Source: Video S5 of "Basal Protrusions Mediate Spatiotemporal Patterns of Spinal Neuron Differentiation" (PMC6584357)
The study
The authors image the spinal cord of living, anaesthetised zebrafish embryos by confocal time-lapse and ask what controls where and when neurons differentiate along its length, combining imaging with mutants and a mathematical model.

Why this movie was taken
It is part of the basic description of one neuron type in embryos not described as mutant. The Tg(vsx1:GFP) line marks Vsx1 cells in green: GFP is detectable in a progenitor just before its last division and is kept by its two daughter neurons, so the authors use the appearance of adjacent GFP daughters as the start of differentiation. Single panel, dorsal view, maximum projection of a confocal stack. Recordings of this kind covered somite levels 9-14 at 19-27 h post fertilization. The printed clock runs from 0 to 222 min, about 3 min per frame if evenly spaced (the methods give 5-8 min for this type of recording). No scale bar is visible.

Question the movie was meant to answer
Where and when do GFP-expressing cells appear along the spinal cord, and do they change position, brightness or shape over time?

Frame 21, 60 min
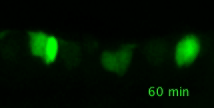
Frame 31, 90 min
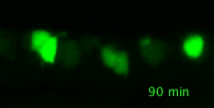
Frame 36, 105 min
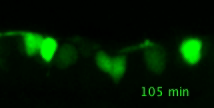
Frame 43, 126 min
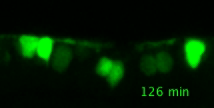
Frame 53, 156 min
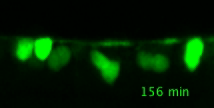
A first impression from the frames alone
A labelled process tip stays on one progenitor for about half an hour, then extends past it shortly before the cell divides. Seen: from about 78-81 min a compact bright spot sits on the basal shoulder of this cell. At 99-105 min it joins a strand with a forked-looking tip, and by 114-120 min the labelled material spreads past the cell toward the far pair. The cell rounds at 117-123 min and appears as two similar daughters at 126 min. The equally faint cell beside the first pair has no comparable lasting spot and shows no proven division. Known: neuronal basal protrusions can carry Delta and delay differentiation. Inference: the parked tip may have held the progenitor back until it moved on. It could instead have promoted commitment, or be an axon tip pausing by chance. The strand still lies above the cell at division, so contact did not clearly end.

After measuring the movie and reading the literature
A neuron's process rests beside a dividing neighbour
In one fish embryo, a young neuron's process rested its tip beside one neighbouring precursor for about 40 minutes and grew past it shortly before that cell divided; with one such event, and one comparison cell giving no clear sign of a delay, nothing shows that the tip held the division back.

Two things cannot be tested here: whether the tip touches the progenitor (this is a projection) and whether it signals. What follows rests on one event, in one of two late progenitors, in one movie.

The sight itself is real. A strand grows out of the central pair at 60-63 min and reaches the right-hand progenitor at 66-69 min, a little earlier than the reader said. Its end becomes a compact spot that stays in place, with a scatter of about half a micrometre relative to the far pair, from 69 to 108 min (scale estimated from Fig 4C). It then moves on 9-10 um by 126 min, when the cell is two-lobed. Drift and splicing do not explain it.

The causal story is not supported. The cell was already making GFP at 30 min, over half an hour before the strand arrived. During the pause it brightened at about the same linear rate as the equally faint cell beside the first pair, which had no lasting tip (0.91 and 0.82 per min). Strands lie over both cells around their divisions, so the process need not leave first. The second cell is marked as a pair by 165 min in Fig 4C, so the reader's "no proven division" needs correcting.

Some measurements go the other way. Before contact the right-hand cell brightened faster than the left; in relative terms it slowed on contact, from 3.7 to 3.0 % per min, while the left sped up from 1.8 to 2.6. It also divided at higher GFP than the central cell had, though the left cell reached the same level. The high raw correlation between the two cells is mostly shared trend and is not counted as evidence. A small delay of mitosis therefore remains possible, and two cells cannot decide it.

The likeliest account is an axon-like process that paused and went on. The Video S5 legend names axon growth at the basal surface, from 96 min, and the strand appears about 48 min after its source cell divided. A retained basal protrusion is a fair rival, since some persist past mitosis. In Video S3 a protrusion tip is also nearly stationary for over an hour.

The paper proposes delay by DeltaD-bearing protrusions, after birth rather than of birth, and does not describe this pause. Fly work links protrusion contact to mitotic timing with opposite signs. What is new is one modest, unexplained coincidence.

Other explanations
1) Tip delays R's division by Delta-Notch until it moves on: about 10%. For: DeltaD on basal protrusions, more Notch reporter nearby; order of events; R's relative GFP rise slowed on contact; higher GFP at division than the central cell. Against: GFP onset precedes contact, linear slope rose rather than fell, strand still over R at mitosis, R becomes a pair no later than tip-free L by the authors' dots. The paper favours an effect on differentiation after birth, not birth time. 
2) Tip promotes division: about 5%. For: R is a pair at 126 min, L only between 135 and 165; in fly notum cells contacting a Delta cell divide first. Against: 1 cell each, L's division time uncertain. 
3) The strand is a basal protrusion retained by a daughter rather than an axon, or the spot is R's own protrusion (4 of 7 NAPs keep one until mitosis): about 11% together. For: bidirectional-looking basal course, link thin at 78-102 min. Against: the strand grows out anew about 48 min after the central division and is continuous with the central pair before and after; the spot is about twice as bright as R. 
4) Tip and cell at different depths: compatible with the best explanation, cannot be excluded. 
5) Noise, drift or splice: about 2%.

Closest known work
Nearest, opened: PMC6584357 (source). Same: processes from neurons and progenitors along the basal surface, proposed to delay neighbours. Differs: population-level, basal protrusions rather than axons, no single contact timed against division. 
Opened, passages: PMC8933001, fly sensory precursors, protrusions inhibit and order mitoses (closest to the holding-back idea, other tissue). PMC4958321, fly notum, Delta contact promotes earlier division (opposite sign). PMC7345741 and PMC7550624, reviews of the zebrafish model. PMC5356445, vsx1 NAPs in the spinal cord. 
Not opened, abstract only: PMC11789279, signalling protrusions in mouse spinal cord. 
Left as new: one 40-min stop of a process tip at a progenitor before its division; not described in the passages read.

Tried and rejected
Automatic tracking of faint progenitors jumped to brighter structures; fixed windows used instead. A measure of L's possible hidden sister was contaminated by the bright pair, so L's division time rests on Fig 4C. The r = 0.99 between R and L was dropped as evidence after detrending. Division requiring departure of the process was rejected: strands lie over both R and L around division. Glow from bright pairs was checked by nearby background, 8-10 throughout, though glow at the cell itself is not excluded.

